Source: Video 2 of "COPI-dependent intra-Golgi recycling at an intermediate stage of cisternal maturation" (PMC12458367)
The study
The authors use budding yeast (Saccharomyces cerevisiae), whose Golgi cisternae are not stacked and can be seen separately. They tag resident Golgi membrane proteins and follow individual cisternae to learn how these proteins are recycled as cisternae change composition.

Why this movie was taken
It is the representative example of a two-colour comparison of Sys1-HaloTag (labelled with a far-red dye) and Kex2-GFP, both resident Golgi membrane proteins, in live untreated cells. Kex2-GFP is presumably shown green and Sys1-HaloTag red; the caption does not state the colours. Spots with both signals look yellow. The grey image shows cell outlines. Upper panel: average projection of the full confocal z-stack. Lower panel: the same, edited to show only the one tracked cisterna; it is empty when that cisterna is not detected. Frames are 2 s apart (121 frames, about 4 min). Numbers overlaid on some frames are seconds since the tracked cisterna first became detectable. Imaged at 23°C; no scale bar is visible in the frames supplied.

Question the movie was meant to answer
When is each of the two proteins present in a single cisterna, and how do their timings compare?

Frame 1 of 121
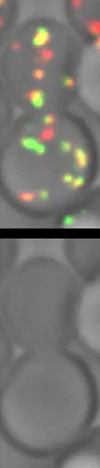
This budding yeast cell, a mother with a large bud, keeps its Golgi as separate cisternae scattered through the cytoplasm, so each one can be followed as it ages. In yeast, other work has shown that a cisterna matures: it begins with early Golgi residents, loses them, acquires later ones, and finally breaks up into carriers. Vesicles sustain this by returning residents from older to younger cisternae, and a protein's arrival and departure times reflect its recycling route. Kex2 is a late-Golgi protease that processes secretory proteins such as pro-alpha-factor; related work places it in a late recycling route that uses the clathrin adaptors AP-1 and Ent5 [PMC13228508]. Sys1 is a membrane protein needed to bring the GTPase Arl3 to the Golgi [PMC4995432]. It is reported to arrive by an intermediate, COPI-dependent route, although a substantial fraction of GFP-tagged Sys1 also enters the AP-1/Ent5 route [PMC13228508]. Its timing should therefore differ from that of Kex2, but perhaps not completely.

Both mother and bud already hold cisternae of mixed composition: assuming the presumed channel assignment, some carry mainly Sys1, some mainly Kex2, and several both. This fits an unsynchronised population at different ages, though one snapshot cannot give the order, and neighbours can overlap in projection. The edited panel is empty, so the cisterna to be tracked has not yet acquired detectable amounts of either protein.

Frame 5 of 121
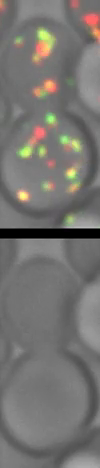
Over these 8 s the cisternae mostly change position rather than identity. They jostle through the cytoplasm within single 2 s steps, probably by diffusion plus some actin-based transport, whereas in other yeast work a cisterna holds a given resident for a minute or more. Near the bud neck, what looked like one cisterna carrying both proteins gives way to a Kex2-rich cisterna with Sys1-rich ones nearby. This was more likely two neighbours overlapping in projection than one membrane sorting its residents in 2 s, which is why a single cisterna has to be isolated.

One small cisterna at the bud's edge does seem to be ending its residence phase. It carries both proteins at first, then dims over the last two frames until only a trace of Kex2 remains. That is compatible with Sys1 leaving slightly before Kex2, but at such low signal one example cannot settle the order. The edited panel is still empty, so the tracked cisterna is not yet detectable.

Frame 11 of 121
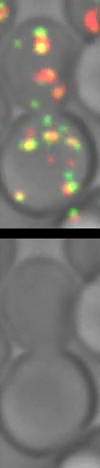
The cisternae keep maturing out of step, and one just inside the rounder cell, near the neck, may be moving from a Sys1-rich to a mixed stage. It carries almost only Sys1 for the first 6 s, then shows Kex2 as well at 8 s and still holds substantial amounts of both at 12 s. This would fit Sys1 arriving first, with Kex2 delivered later by vesicles from older cisternae. However, a Kex2-rich neighbour lies very close, so overlap or contact could produce the same mixture.

That neighbour shows how misleading contact can be. It starts Kex2-weighted, a Sys1-rich structure lies against it for about 4–6 s, and it ends with both proteins in roughly equal amounts. A late cisterna would not be expected to regain Sys1, so fusion with a younger membrane or two membranes overlapping in projection is more likely than maturation. Just across the neck, a weakly labelled cisterna with both proteins ends as a faint spot of mainly Kex2, again suggesting that Sys1 leaves earlier, though brightness fluctuates from frame to frame at this level.

The tracked cisterna remains undetected, so its timing cannot yet be read.

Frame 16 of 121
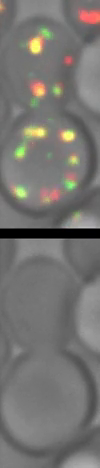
Maturation continues in several cisternae, and one in the rounder cell, a mixed cisterna on the side away from the large pale neighbouring cell, turns Kex2-weighted. It carries both proteins strongly for about 4 s; over the next 6 s its Sys1 falls unevenly to about a third of its peak while Kex2 holds steady. This is the direction expected if Sys1 is recycled out before Kex2, probably in vesicles bound for younger cisternae. Only three frames show it, other membranes are strung out alongside, and some of its Sys1 may have belonged to a neighbour, so it is a hint rather than proof. A cisterna nearer the neck shifts the other way, from Sys1-weighted to roughly balanced, as expected if Kex2 is still arriving.

Smaller structures are harder to read. One Sys1-only spot near the cell centre brightens slightly, then fades within about 10 s without gaining clear Kex2, so it may be a transient carrier or a cisterna that moved away. Another becomes mixed only after a Kex2 spot comes close, so overlap is possible.

The tracked cisterna is still undetected, so the order of departure remains provisional.

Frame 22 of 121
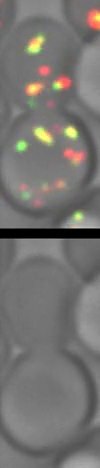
Cisternae at both ends of the residence phase are visible here. In the narrower cell, a faint Sys1 spot near the neck, on the side facing the large pale cell, strengthens over roughly 10 s into a bright Sys1-rich cisterna. A Kex2 spot lies against it, but the two remain resolvable. This is what early Sys1 delivery would look like, although movement or fusion of small cisternae could also raise the signal. A second Sys1-rich structure brightens in the rounder cell, among crowded neighbours.

At the rounder cell's far end from the neck, a mixed cisterna becomes mainly Kex2 within about 4 s, then dims, as expected if Sys1 is recycled before Kex2. The Kex2-weighted cisterna on the side away from the pale cell looks fully mixed at 2 s into this interval, is lost against a mixed neighbour for a few seconds, and re-emerges beside it as almost pure Kex2. That passing mixture is probably overlap, and the Kex2-rich state is now clearer than before.

The tracked cisterna remains undetected.

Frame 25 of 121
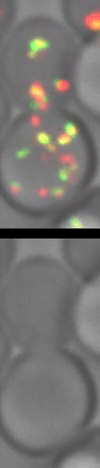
Positions change more than composition over these 6 s, but one late cisterna may be ending its Kex2 phase. In the rounder cell, the almost pure Kex2 cisterna gains no Sys1 and becomes smaller and dimmer, as expected if Kex2 is leaving in carriers, although a shift in its shape or orientation could also contribute.

The elongated mixed structure nearer the neck swings from mixed to Kex2-weighted and back within 4 s, then gives way to a compact mixed cisterna, with a second, more Sys1-weighted one nearby. That reversal is too fast for maturation and points to crossing neighbours.

In the narrower cell, the bright Sys1-rich cisterna facing the pale cell keeps its identity while a small Kex2 structure shifts around it, so close contact has not produced lasting mixing. The cisterna farthest from the neck becomes more Kex2-weighted, possibly through Sys1 loss, but its irregular shape suggests more than one cisterna. The tracked cisterna remains undetected.

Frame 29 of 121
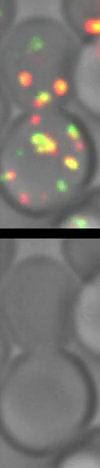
The almost pure Kex2 cisterna in the rounder cell now nears the end of its residence phase, fading gradually to a trace over 8 s without regaining Sys1. This strengthens the case for Kex2 leaving last, probably in carriers, although drift could contribute. The cisterna farthest from the neck in the narrower cell also ends as faint Kex2, but it was still bright and mixed 2 s earlier, so this drop may not be all maturation.

Two Sys1-rich cisternae in the narrower cell may be starting to receive Kex2. The one facing the pale cell gains signal inside its outline, and the other, newly separated from its mixed neighbour near the neck, shows a slight gain in the last frame.

In the rounder cell, mixed cisternae crowd together. A strand briefly links them to a Sys1-rich one, possibly a tubule or movement during the z-scan. That cisterna appears fully mixed within 2 s after a Kex2 spot approached, suggesting overlap or fusion rather than gradual delivery. The tracked cisterna remains undetected.

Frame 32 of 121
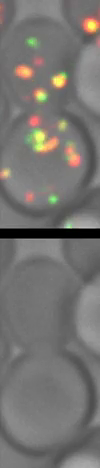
The Sys1-rich cisterna facing the large pale cell now clearly acquires Kex2. Kex2 is confined mostly to its centre at first, then strengthens over about 6 s until both proteins fill most of the structure while Sys1 remains. This strengthens the earlier case for Sys1 arriving first, with Kex2 probably delivered in vesicles from older cisternae. A small Kex2 structure touches its edge only in the last frame, after the gain began, so overlap with that structure is unlikely to explain it. The other Sys1-rich cisterna in this cell gains much less, if anything.

Just across the neck, a Sys1-only spot brightens slightly without Kex2, as a younger cisterna might. Meanwhile, the fading Kex2 cisterna in the rounder cell is no longer discernible, consistent with the end of its residence.

The faint Kex2 cisterna farthest from the neck in the narrower cell becomes compact and bright again before dimming, so it has not yet departed. The tracked cisterna remains undetected.

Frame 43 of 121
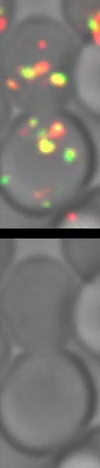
Both halves of the exchange now appear in what seems to be one cisterna. In the narrower cell, the Sys1-rich cisterna that had lagged behind gains Kex2 over roughly 4–8 s, then becomes Kex2-weighted by 22 s as Sys1 declines. The path is uneven: it swings back toward Sys1 at about 6 and 16 s, the second time while a small Sys1-rich cisterna lies against it. The Sys1 patch seen at its edge is therefore probably a neighbour, though a subdomain remains possible. The cisterna facing the pale cell holds both proteins throughout.

Two older cisternae in this cell, near the neck and farthest from it, dim to Kex2 traces and disappear, probably as Kex2 leaves in carriers. Meanwhile a faint Sys1 spot grows over roughly 10 s into a bright Sys1-rich cisterna; its slight Kex2 gain in the last frame coincides with contact, so overlap is possible.

In the rounder cell, the cisterna at the edge and another on the side facing the pale cell go from mixed to Kex2-rich, again suggesting earlier Sys1 recycling, although crowding obscures the second one's origin. The tracked cisterna remains undetected.

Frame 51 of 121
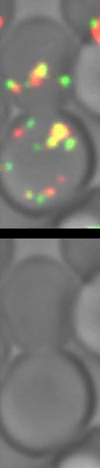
Two cisternae in the narrower cell now show opposite halves of the exchange at the same time. The one facing the large pale cell holds both proteins for about 8 s, then loses Sys1 over the next 8 s and ends as a smaller, almost pure Kex2 cisterna. Because it stays clear of its neighbours, this is among the best evidence here that Sys1 is recycled out before Kex2.

Meanwhile, the newly grown Sys1-rich cisterna beside it acquires Kex2, first in a small region and then across most of its area within about 10 s. The gain continues after it separates from its Kex2-weighted neighbour, so the overlap I suspected earlier does not explain it; vesicular delivery from older cisternae is more likely. A Sys1-rich lobe at its neck-facing end could be a subdomain or a second cisterna.

That Kex2-weighted neighbour loses its remaining Sys1 and dims. In the rounder cell, a Sys1-rich cisterna also becomes more mixed, but contact with another mixed one leaves this ambiguous. The tracked cisterna remains undetected.

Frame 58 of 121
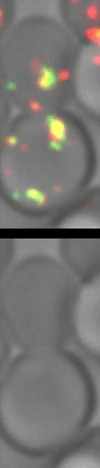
The cisterna facing the large pale cell now completes its residence phase. Having already lost Sys1, it keeps strong Kex2 for about 2 s, then fades to a trace by 8 s and is gone by 10 s, probably as Kex2 leaves in carriers. This extends the Sys1-before-Kex2 departure into one nearly continuous history. A Sys1-only spot appears beside it and persists for about 10 s without Kex2. It is probably a younger cisterna, since the two were briefly resolved side by side, so the old one did not switch back to Sys1.

A small Sys1-rich cisterna separates from its Kex2 neighbour and moves to the bud neck, retaining only a little Kex2. The central mixed cisterna loses its distinct Sys1-rich lobe, but shifting Kex2-rich regions suggest several overlapping membranes.

In the rounder cell, a Kex2-rich cisterna near the large mixed one also fades. Farthest from the neck, a Sys1-rich cisterna becomes mixed only on meeting a Kex2-containing neighbour, so overlap or fusion is possible. The tracked cisterna remains undetected.

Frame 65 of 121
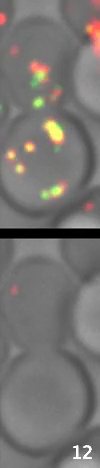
The tracked cisterna has now begun its detectable life, in the narrower cell well away from the bud neck, and it begins with Sys1 alone. Nothing stands out from background at 0 s; Sys1 is faint at 2 s, plain at 4 s, undetectable at 6 s and faint again at 8 s, before settling into a small but clear signal at 10–12 s with no visible Kex2. The early gap is probably flicker of a small, moving membrane near the detection limit, so the true start is uncertain by several seconds, and the 4 s spot could even be a separate small structure. Because this cisterna is isolated, it supports Sys1 arriving first without the overlap problem.

In the rounder cell, at least two small Sys1-only cisternae on the side away from the pale cell appear to start receiving Kex2. One gains it at about 10 s and the other at 12 s, with Sys1 retained, which would fit vesicular delivery. The steps are abrupt, though, and nearby spots had just regrouped, so swapped identities or contact remain possible.

A Kex2-rich spot beside the large mixed cisterna dims to a trace, probably finishing its residence. The crowded central structure in the narrower cell stretches into Sys1-rich and Kex2-rich parts, supporting several membranes there.

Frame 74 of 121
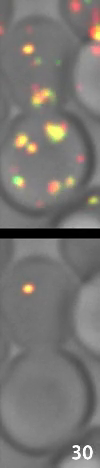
The tracked cisterna passes from a Sys1-only stage to one holding both proteins, giving the cleanest evidence so far that Sys1 arrives first. Sys1 climbs steeply from 12 s and is still rising at 24–26 s, when Kex2 joins it, so the two delivery phases overlap. By 24 s Kex2 occupies part of the cisterna, and by 28–30 s it is strong across most of it while Sys1 remains. Kex2 therefore becomes detectable roughly 20 s after Sys1 is first visible. A brief Kex2 signal does overlie the cisterna at 16 s in the full projection, but it is gone at 18–22 s and is absent from the edited view, so it was probably a passing membrane at another depth. No persistent Kex2-bearing neighbour touches the cisterna when the lasting gain begins, so vesicular delivery from older cisternae is more likely than overlap or fusion. The initial one-sided Kex2 signal could reflect uneven delivery or movement between channel exposures.

In the same cell, a Sys1-rich structure between the tracked cisterna and the neck fades to a faint Kex2-weighted remnant, perhaps by losing Sys1, though its earlier identity is uncertain. The neck cluster reshuffles too fast to interpret as maturation. In the rounder cell, the two small cisternae that had gained Kex2 still carry both proteins, suggesting lasting acquisition.

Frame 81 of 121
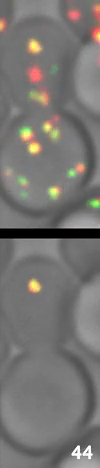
The tracked cisterna is in a phase when both residents coexist, but it is not static: Kex2 is still accumulating. Its Kex2 signal roughly doubles between 30 s and 42–44 s, while Sys1 rises a little to its peak near 34 s and then shows no sustained loss. Kex2 has therefore arrived without displacing Sys1, so net Sys1 export probably begins later. The brightest parts are clipped in the display, so small changes within this plateau could be hidden. The Sys1-rich end at 34 s is gone by 36 s, which suggests movement between exposures or transient unevenness rather than lasting sorting.

Between it and the neck, weak Sys1 signal consolidates over roughly 8 s into a bright, nearly Kex2-free cisterna, as a younger cisterna would look; joining of several small structures could contribute.

In the rounder cell, the large mixed structure near the neck shrinks and resolves into two dimmer spots, one mixed and one Kex2-weighted, so it probably contained several cisternae, some of them ageing. The mixed pair beside it touches and separates again, so contact did not mean lasting fusion. A Sys1-only spot on the side nearest the pale cell brightens, then shows some Kex2 at 44 s, but a Kex2 neighbour lies close.

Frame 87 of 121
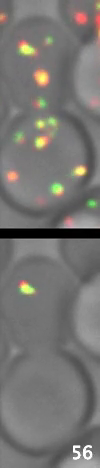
The tracked cisterna remains in the phase when both residents coexist, with its balance drifting toward Kex2. Sys1 is slightly dominant at 44 s, and Kex2 matches or exceeds it from about 48 s, without clear Sys1 loss. The cisterna elongates from 52 s, but its Sys1-weighted end switches sides between 54 and 56 s, so movement between exposures is likelier than stable sorting.

Its neighbour toward the neck repeats the entry sequence. Almost purely Sys1 at 46 s, it shows Kex2 by 48 s and becomes strongly mixed over the next 4–6 s while keeping Sys1. The gain begins before it nears the tracked cisterna, favouring vesicular delivery, although a faint Kex2 spot beside it at 44 s could have contributed.

In the rounder cell, the cisterna nearest the pale cell now holds both proteins stably while its Kex2 neighbour remains resolvable and fades, so overlap no longer explains that gain. A strand joining two cisternae near the neck at 52 s is gone by 54 s, perhaps a transient tubule or motion; the outer one ends dim and Kex2-weighted.

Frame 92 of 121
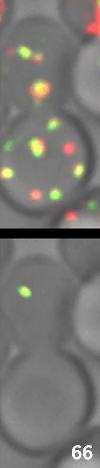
The tracked cisterna is probably starting to lose Sys1 while keeping Kex2. Sys1 drops to about a third at 58–60 s, partly returns at 62 s, and declines again to under half its 56 s level by 66 s, while Kex2 barely changes. This is the direction expected if Sys1 is recycled first, but the first drop should not be counted as departure. A mixed neighbour crowds the cisterna at just those two times, and Sys1 in the two together does not fall, so imperfect separation of the pair is the likelier cause. The later decline, from 62 to 66 s, is steadier. Its neighbour toward the neck keeps both proteins, with Kex2 strengthening until about 60–64 s, although a small mixed structure meets it there.

In the rounder cell, younger stages continue. At the edge away from the pale cell, a Sys1-rich cisterna becomes mixed within 4–6 s as Kex2 rises. This would fit vesicular delivery, but a mixed cisterna lay in the same place just before, so two neighbours exchanging position is also possible. A faint Sys1 spot on the side facing the pale cell grows from 58 to 66 s without Kex2, as a new entrant would; another Sys1-only spot, farthest from the neck, also brightens.

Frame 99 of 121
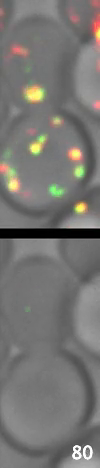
The tracked cisterna reaches the end of its residence phase, with Sys1 leaving before Kex2. Both proteins are present at 66 s, but by 70 s Sys1 is about a fifth of its plateau while Kex2 is still at full strength. Kex2 then halves by 72–76 s, leaving a weak spot at 76 s and barely a trace at 80 s, probably as it leaves in carriers. By half-peak brightness, Sys1 departs roughly 10 s before Kex2, and its last trace disappears only about 4 s earlier. Small Kex2 and Sys1 spots crowd it until 76 s, and it then moves abruptly before fading alone at 78–80 s, so the order is better supported than the exact interval. This cisterna therefore gains Sys1 about 20 s before Kex2 is obvious and loses it perhaps 5–10 s earlier, consistent with Sys1 entering a recycling route sooner.

In the rounder cell, the Sys1-only cisterna facing the pale cell becomes mixed by 76–80 s while staying resolvable from its increasingly Kex2-rich neighbour, suggesting vesicular delivery. The cisterna farthest from the neck becomes almost pure Kex2. Sys1-rich structures beyond the fading tracked cisterna may be younger ones.

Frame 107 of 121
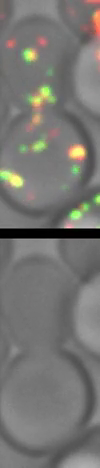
The tracked cisterna has completed its residence phase: its last trace of Kex2 is gone by 82 s and it does not return over the following 14 s.

Other cisternae repeat parts of this sequence. In the rounder cell, the almost pure Kex2 cisterna farthest from the neck shrinks and fades to barely a trace in about 14 s, probably as Kex2 leaves in carriers. The central mixed cisterna loses most of its Sys1 between roughly 6 and 10 s into this interval, then stretches and dims while still Kex2-rich. This again favours earlier Sys1 recycling, although a Kex2 neighbour merges with it in projection. The cisterna facing the pale cell enlarges and its Kex2 increases while Sys1 remains, even as its separate Kex2 neighbour fades.

In the narrower cell, the Sys1-rich structure beyond the tracked site acquires Kex2 within about 6 s. Its balance then fluctuates, so Sys1 departure is not established. The large mixed structure at the neck resolves into several spots, suggesting clustered cisternae or fragmentation.

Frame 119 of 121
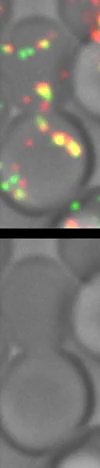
The remaining cisternae keep repeating parts of the tracked cisterna's sequence, so its history is unlikely to be an exception. In the rounder cell, a faint Sys1 spot between the neck and the large mixed cisterna grows within 2–4 s into a Sys1-rich one. Some Kex2 shows in it at 8–14 s but almost none at 16 s, probably because small Kex2-bearing neighbours were passing. Kex2 then returns by 20 s and is strong from 22 s. That lasting gain begins while the large cisterna is still separate, favouring vesicular delivery, although the two touch by 24 s. The large cisterna retains both proteins as its Kex2 neighbour fades away. The stretched, Kex2-rich central structure breaks into dim spots and disappears, as an ageing cisterna would.

In the narrower cell, the cisterna beyond the tracked site loses more than half its Sys1 by 6 s and shows only a trace at 12 s, with Kex2 still strong. A little Sys1 reappears at 14–20 s as Sys1-bearing neighbours come alongside, and by 22–24 s it is a pair of dim, pure Kex2 spots. Sys1 therefore leaves before Kex2 here too, though contact blurs the final step. A flanking Sys1-only spot gradually becomes mixed over 12–20 s; another follows, but its identity is less certain. The tracked cisterna stays absent.

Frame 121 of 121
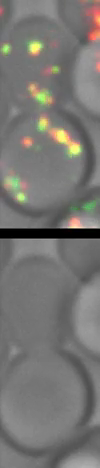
The cisternae are still at different stages as the movie ends, but most changes over these last 4 s are too fast to be maturation. In the narrower cell, the mixed structure near the neck stretches into Sys1-rich and Kex2-rich parts, then resolves into a Sys1-weighted spot beside a Kex2-rich one, so it probably held at least two cisternae. Facing the pale cell, a Sys1-only spot seems to become mixed, but separate Sys1 and Kex2 spots then lie side by side, arguing against conversion. The Kex2-only pair disappears from its site, through departure or movement.

In the rounder cell, a Sys1 spot near the centre brightens with little Kex2, as a young cisterna would. The two large mixed cisternae touch but stay resolvable.

The tracked cisterna has not returned. It gained Sys1 about 20 s before obvious Kex2, carried both for roughly 40 s, and lost Sys1 somewhat before Kex2. This fits earlier Sys1 recycling, but timing alone does not identify COPI as the carrier.

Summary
Yeast Golgi cisternae mature individually: each gains and loses resident proteins, which in other work are returned to younger cisternae by vesicles. Throughout this 4 min movie, both cells held cisternae of different ages.

One cisterna facing the large pale cell became Sys1-rich by about 42 s of movie time and clearly acquired Kex2 by about 56–62 s. It lost Sys1 at roughly 92–100 s, and its Kex2 was gone by about 110 s.

The edited cisterna became detectable near 116 s, the zero of its own clock. On that clock, Sys1 flickered at 2–8 s and then grew alone until about 22 s. Kex2 appeared at 24 s, while Sys1 was still rising, and went on accumulating until about 42 s. Sys1 was mostly lost by 70 s, when Kex2 was still strong. Kex2 then faded to a trace at 80 s and was gone by 82 s, probably leaving in carriers. It did not return.

Several other cisternae repeated parts of this order, so it is probably general, although crowding made many histories ambiguous.

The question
Assuming the presumed channel assignment, Sys1 arrives first and leaves first, with a long overlap. In the tracked cisterna, Sys1 is detectable from about 2 to 76 s (with a gap at 6 s) and Kex2 from about 24 to 80 s. By half-peak brightness, Sys1 spans roughly 18–62 s and Kex2 31–73 s. Sys1 thus leads by about 13 s on arrival and 10 s on departure, though clipped bright areas and twofold flicker make these approximate.

The movie answers the order of arrival clearly: frames 59–74 show an isolated cisterna containing Sys1 before Kex2, apart from a passing Kex2 signal at 16 s. Frames 74–92, including frame 87, show coexistence. It answers departure less firmly. Frames 92–100 show Sys1 lost perhaps 5–10 s before Kex2, but neighbours crowd the cisterna at 58–76 s. Frames 43–58 support the same order elsewhere. Overall signal in the cells does not decline steadily, so bleaching does not explain the losses. One example cannot give average timings or identify the recycling carrier.

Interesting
Kex2 arrival does not promptly displace Sys1: they coexist for about 40 s. Sys1 export may need a later trigger, or Sys1 may be recycled and resupplied during this time. Related work reports that Sys1 arrives by a COPI-dependent intermediate route but that a substantial fraction of GFP-tagged Sys1 also enters the AP-1/Ent5 route used by Kex2 [PMC13228508]. Such leakage could help explain why Sys1 lingers until close to Kex2's departure. I am confident of the overlap, not its cause. Photobleaching Sys1 in one mixed cisterna would test resupply; rapid COPI or AP-1 inactivation would test the export routes.

Kex2 first appears on one side of the tracked cisterna, and uneven ends recur at 34 and 54–56 s. This could mean local vesicle delivery or transient domains, but confidence is low because the cisterna moves between exposures. Simultaneous two-channel, faster or super-resolution imaging would help.

Cisternae often cluster near the bud neck, touch and separate, occasionally with a short-lived strand between them. This could reflect shared transport tracks, tethering or brief exchange. Clustering is moderately certain; exchange is speculative. Actin disruption would test transport, and photoconverting a resident protein in one cisterna would reveal any transfer.

